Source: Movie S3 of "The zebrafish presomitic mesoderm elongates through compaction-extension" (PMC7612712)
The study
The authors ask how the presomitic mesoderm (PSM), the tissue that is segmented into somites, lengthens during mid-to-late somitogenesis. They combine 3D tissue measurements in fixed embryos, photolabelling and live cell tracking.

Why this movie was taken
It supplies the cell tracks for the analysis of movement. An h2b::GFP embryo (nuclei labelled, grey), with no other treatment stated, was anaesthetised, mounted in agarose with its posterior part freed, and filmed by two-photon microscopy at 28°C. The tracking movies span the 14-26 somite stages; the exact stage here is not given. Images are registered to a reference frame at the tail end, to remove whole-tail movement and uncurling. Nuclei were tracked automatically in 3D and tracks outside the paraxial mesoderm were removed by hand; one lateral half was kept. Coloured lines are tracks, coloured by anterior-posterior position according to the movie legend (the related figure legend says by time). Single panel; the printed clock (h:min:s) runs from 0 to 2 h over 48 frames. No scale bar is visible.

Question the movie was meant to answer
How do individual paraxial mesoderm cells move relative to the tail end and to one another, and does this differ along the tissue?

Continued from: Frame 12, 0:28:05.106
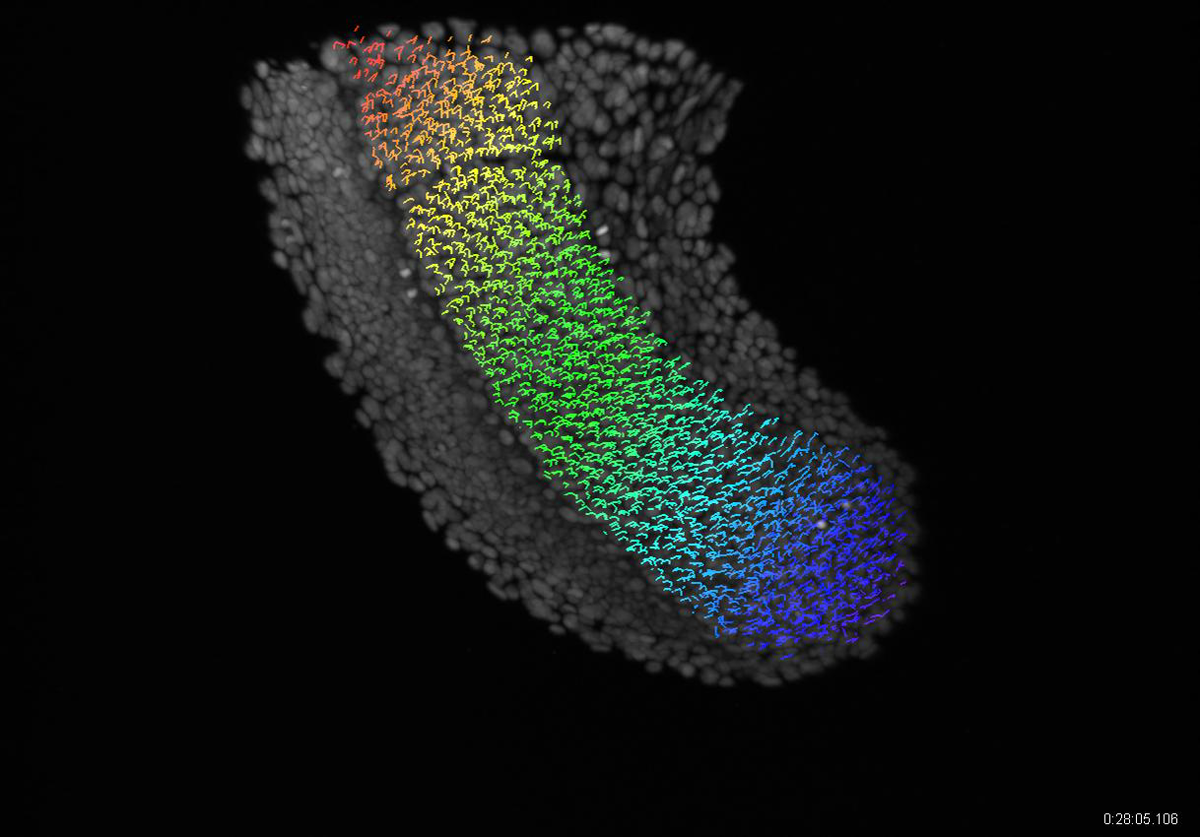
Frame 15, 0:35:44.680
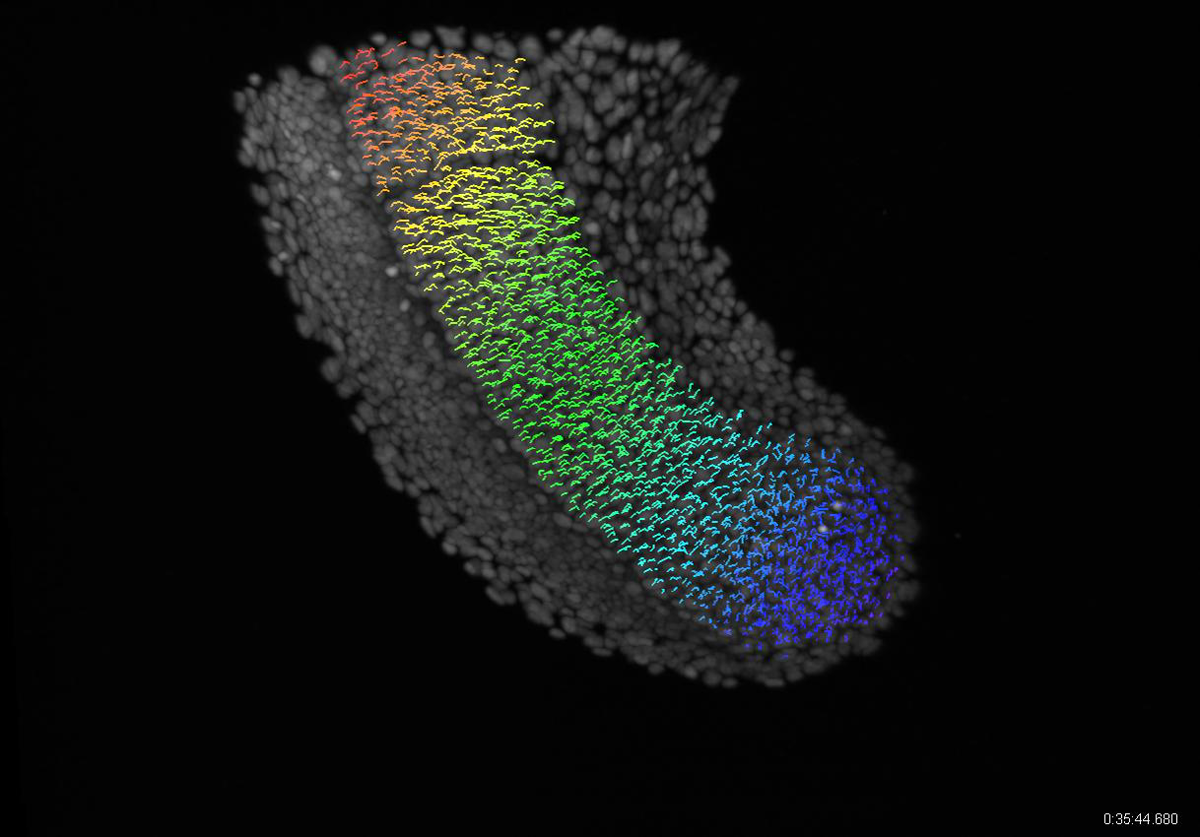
The paraxial mesoderm is still carried as one body, now swinging dorsally. PSM tracks run almost parallel across the axis, and the probable neural tube and ventral nuclei shift the same way while the tip stays nearly fixed. Displacement shrinks toward the tailbud, which fits residual rotation about the registered end. The anterior cells moved dorsally and slightly back toward the tip, so this interval gives no evidence of elongation, and the band has not clearly narrowed.

As the shared shift drops out of the recent trails, tailbud tracks become short and differently directed again. Their earlier alignment was therefore probably tissue motion, and local mixing remains plausible. Cells on either side of the anterior track-poor gap move together without visibly crossing it, as expected at a somite boundary.

The neural tube pair has moved further apart, supporting division. The ventral pair has dimmed, perhaps through chromatin decondensation or a depth change. The two tailbud spots persist without separating, leaving their fate unresolved.

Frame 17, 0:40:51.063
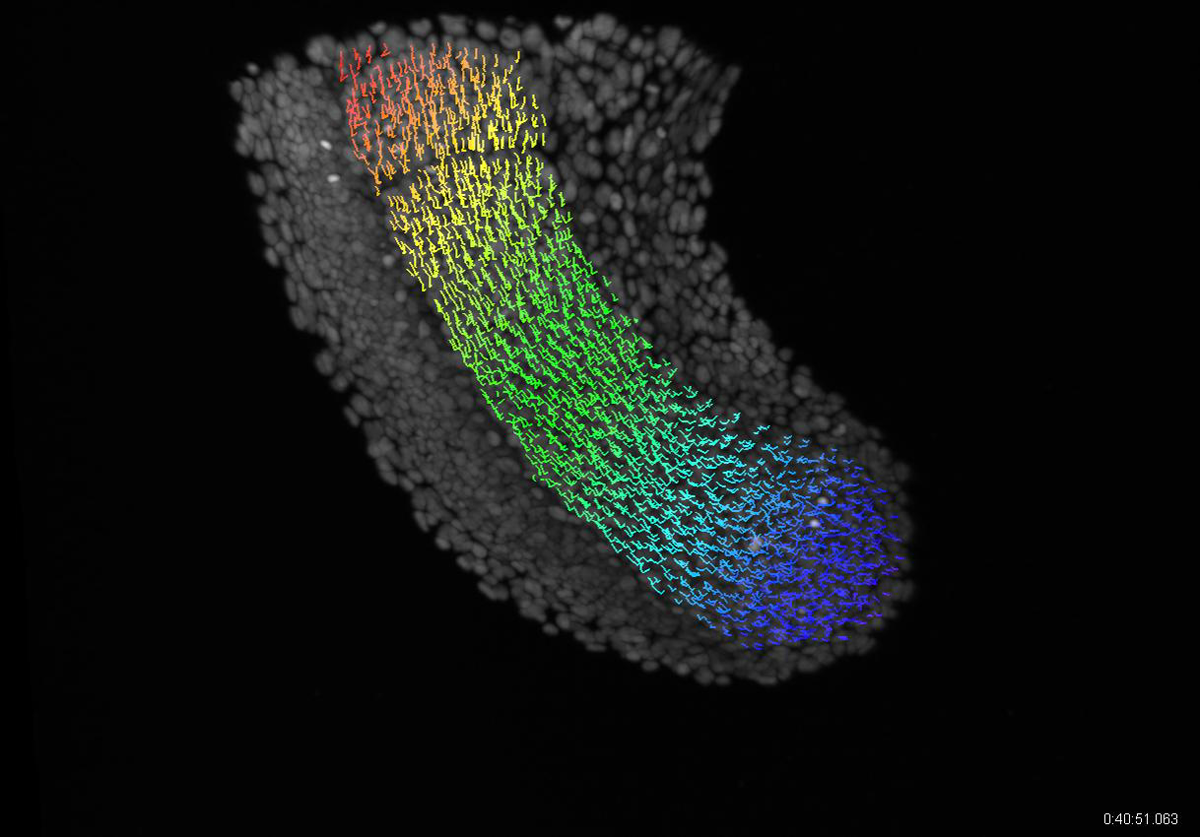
The paraxial mesoderm has reversed its recent dorsal swing and is again being left behind anteriorly by the tail end, as one cohesive body. PSM tracks turn sharply and then run nearly parallel along the axis. Anterior cells shift by roughly a nuclear diameter, and the shift shrinks posteriorly. Nuclei of the probable neural tube move in the same way, so whole-tail straightening or stretch explains this better than PSM migration. The band keeps its width, giving no sign of convergence.

Tailbud tracks also share an anterior-dorsal shift, which hides most local mixing; neighbours differ only in small ways.

The track-poor cleft now spans nearly the full band, and cells on both sides move together without visibly crossing it, as at a somite boundary.

In the anterior neural tube, one condensed nucleus has split into two bright, separating bodies within five minutes, a probable anaphase. The earlier neural tube pair keeps its spacing, whereas the tailbud spots stay close, and a third compact nucleus has brightened anterior to them, its fate unknown.

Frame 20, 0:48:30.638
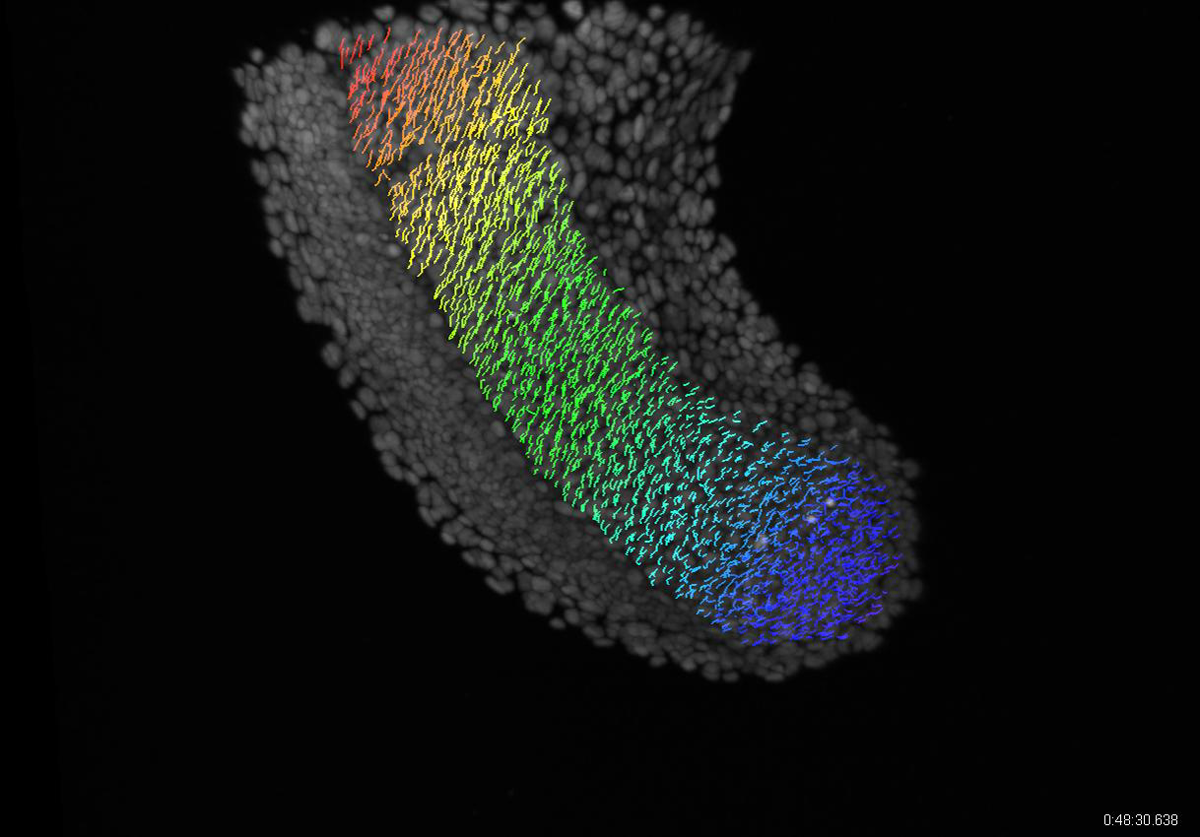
The paraxial mesoderm is again swinging ventrally as one body, so most of the new displacement comes from whole-tail motion and not from PSM cells rearranging. Cells first continued anteriorly, then turned together, and through the mid and posterior PSM their parallel tracks now cut across the tissue axis. Nuclei of the probable neural tube and the ventral tissue move with them. Displacement falls toward the tailbud, but the tip also shifts slightly ventrally, so a small translation probably adds to residual rotation. The band keeps its width, and any axial lengthening is too small to separate from this motion.

Tailbud neighbours still differ in direction beneath the shared shift, so local mixing remains plausible. The slanted trails now partly obscure the somite-boundary cleft, though its dorsal notch persists.

The two bright bodies in the anterior neural tube faded within about five minutes, as expected if daughter chromatin decondenses after anaphase, although a change in depth could look similar. The tailbud spots persist, their spacing merely fluctuating.

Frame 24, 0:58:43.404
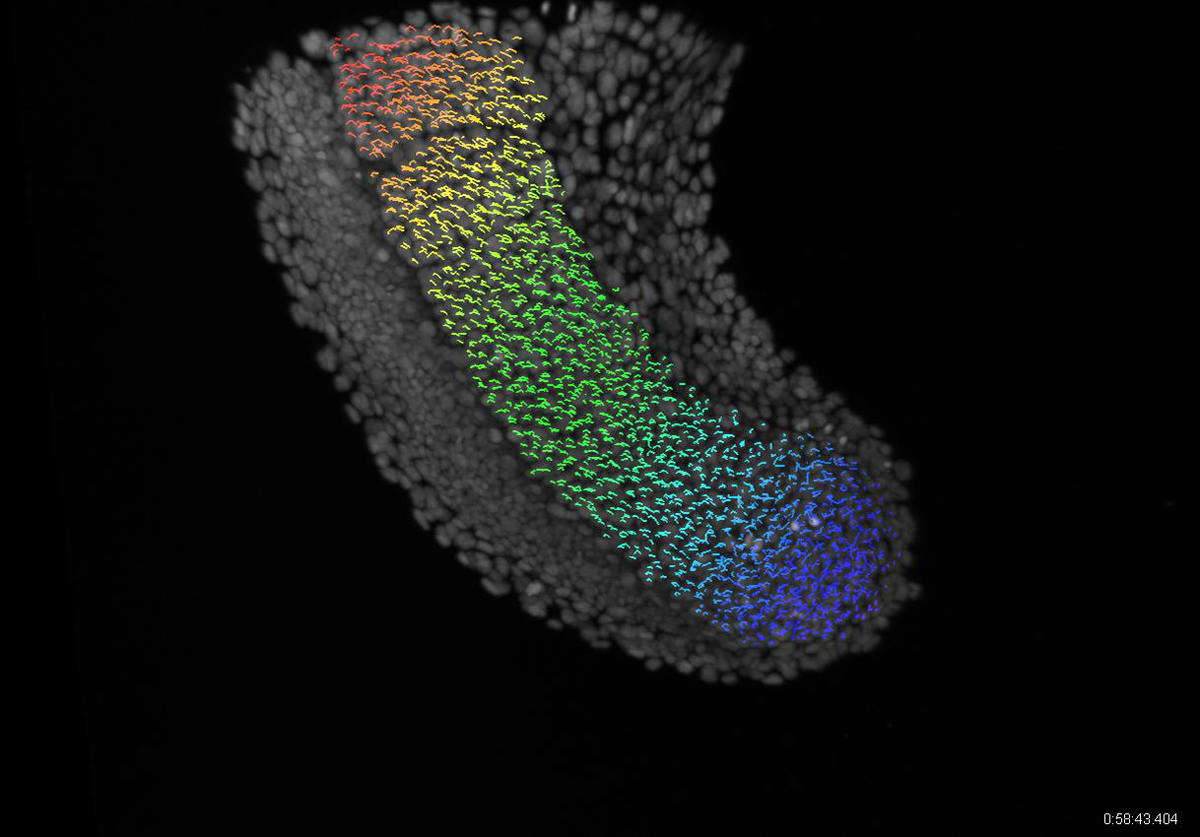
The paraxial mesoderm swung back dorsally as one cohesive body and then slowed. Tracks from the anterior cells into the tailbud turned together across the axis, then ended in a small posterior hook. Probable neural tube and ventral nuclei drifted with them, mostly by less than a nuclear diameter. Residual tail movement explains this better than PSM migration. Both edges of the band moved together, so convergence and measurable elongation remain unsupported.

As the shared shift faded, tailbud neighbours again left short, differently directed tracks, consistent with local mixing, while PSM neighbours stayed aligned. The somite-boundary cleft is clearer now that trails run along it, and no cell visibly crosses it.

The two compact tailbud bodies have now stayed bright and condensed for almost an hour, one to two nuclear diameters apart. Dividing daughters should have decondensed by now, so dying fragments seem more likely. The third nucleus, just anterior to them, is larger and fainter, with clumped chromatin that now looks two-lobed; it may be preparing to divide or starting to fragment.

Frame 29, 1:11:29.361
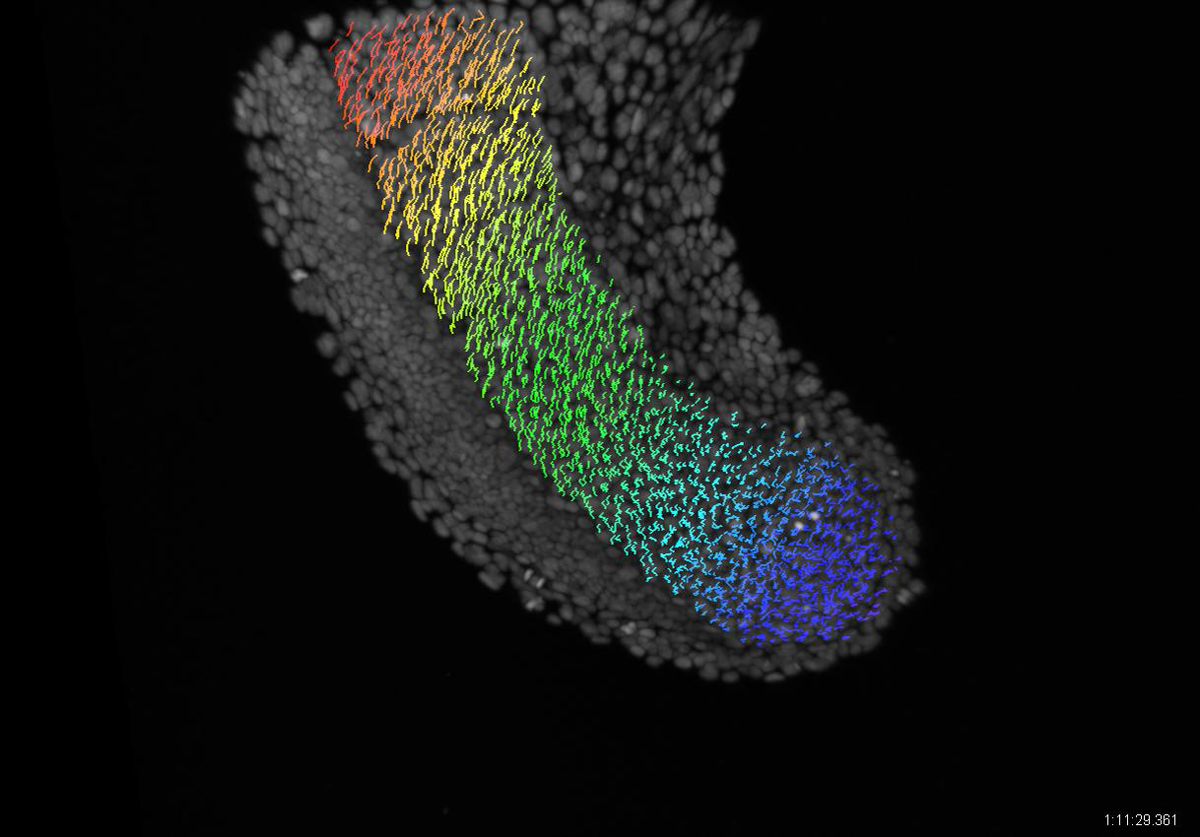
The paraxial mesoderm reversed again. After a brief stall it moved steadily anteriorly as one cohesive body, with a ventral tilt late on, and anterior cells shifted by about one to two nuclear diameters. Parallel tracks shorten toward an almost fixed tip, and ventral and probable neural tube nuclei move similarly, so residual rotation or uncurling probably accounts for much of this. Part of the movement does lead away from the tip, leaving room for modest lengthening of the whole tail, but the band has not clearly narrowed.

PSM neighbours still travel together, and cells flank the somite-boundary cleft without visibly crossing it. Tailbud tracks stay short and differently directed, consistent with local mixing.

Within the tracked tissue, the third condensed nucleus near the tailbud spots split early in the interval into two bright, parallel plates. They moved from about one to two nuclear diameters apart and faded within roughly ten minutes, a probable anaphase and decondensation in a paraxial progenitor. This supports mitosis over fragmentation for that cell. The two small tailbud spots stayed compact, keeping death more likely for them. Near the dorsal margin one surface or neural nucleus condensed into a single bright body, and a few bright nuclei in the band may be mitotic.

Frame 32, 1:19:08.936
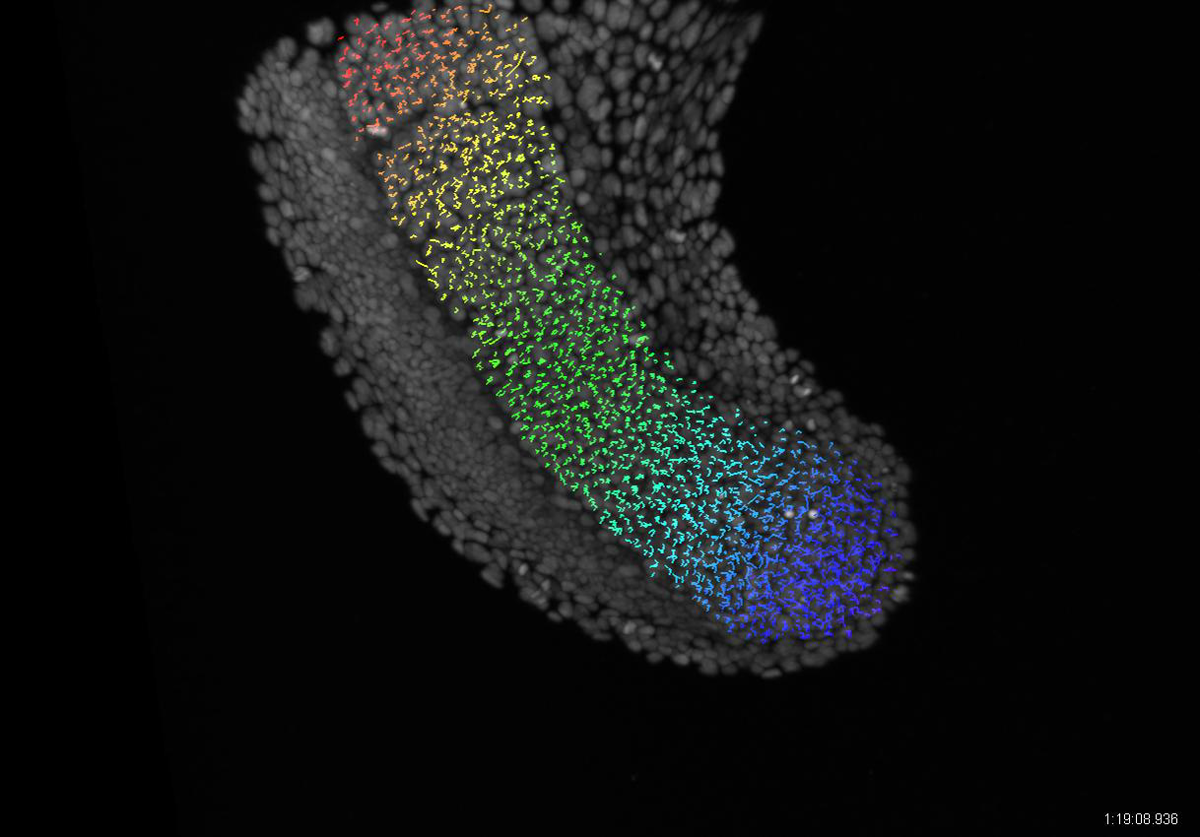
The paraxial mesoderm has almost stopped being swept along. After a brief shared ventral shift that reached into the tailbud, tail movement died away and PSM trails shrank to hooks mostly shorter than a nucleus. PSM cells therefore make little net movement of their own over minutes, supporting the view that the earlier long tracks were mainly whole-tail motion. Small differences between neighbours now show, but PSM cells do not visibly change places, and tracking error could contribute. Tailbud trails are no longer shorter or clearly less aligned than PSM ones, so part of the earlier regional contrast came from there being less shared motion near the registered tip. The band keeps its width.

With fewer trails covering it, the somite-boundary cleft stands out, and a fainter track-poor line about one block posterior may be the next boundary forming.

The condensed dorsal-margin nucleus remains a single body with clumped chromatin, slightly dimmer, and has not divided. A new bright pair at the tailbud's ventral edge is a probable division. The two tailbud spots have moved slightly apart but remain compact, so death still seems likelier than division.

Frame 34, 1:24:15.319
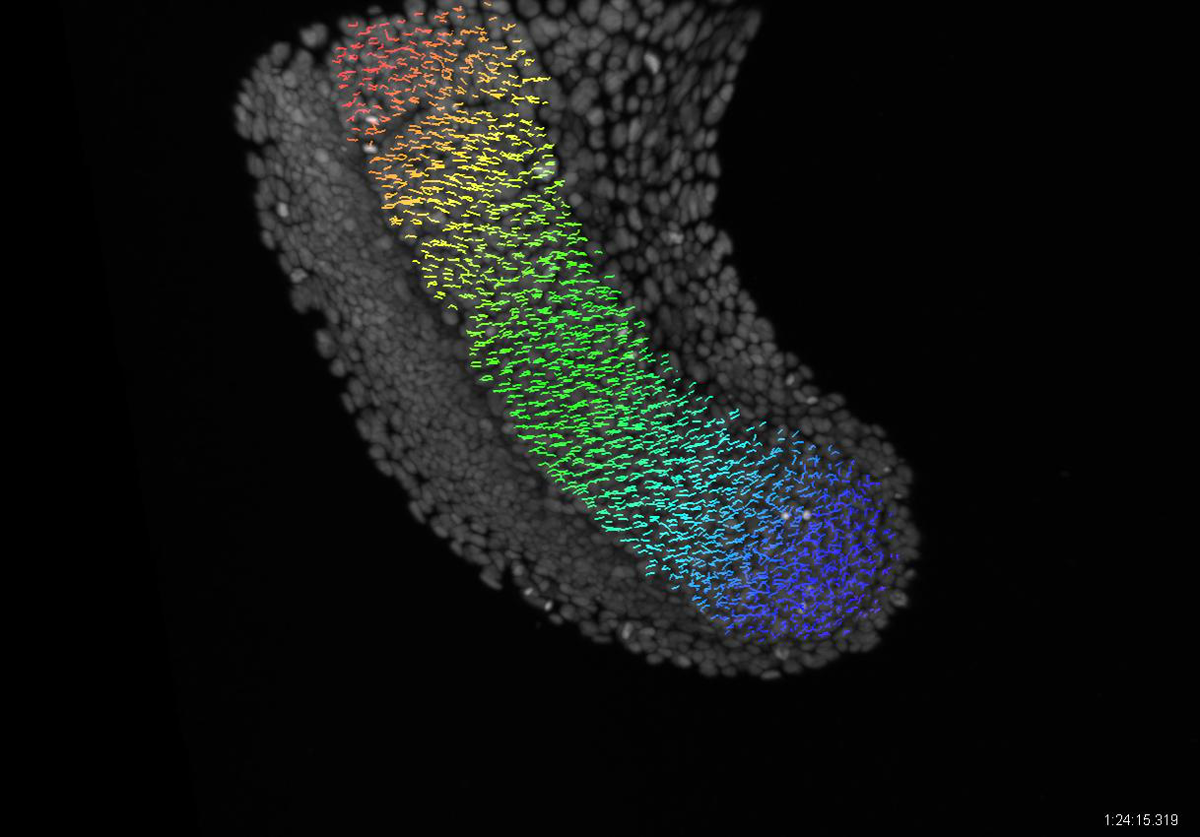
The paraxial mesoderm was swept up again as one cohesive body, so its recent near-stillness was only a pause. PSM and anterior tracks became long and nearly parallel, running dorsally and somewhat anteriorly. Most of the shift, about half a nuclear diameter, came in the first half of the interval. The neural tube's outer edge moved similarly, and both edges of the band moved together, so residual tail movement explains this better than convergence or migration. In the tailbud, shorter tracks still differ between neighbours, leaving local mixing plausible.

At the dorsal end of the somite-boundary cleft, a condensed chromatin body split into two separate bright bodies, a probable anaphase oriented roughly along the body axis; whether this cell is paraxial or neural is unclear. The pair at the tailbud's ventral edge moved further apart and dimmed, strengthening the division reading.

The two compact tailbud spots drew closer again, so the gradual separation I noted was probably fluctuation; death remains likelier than division.

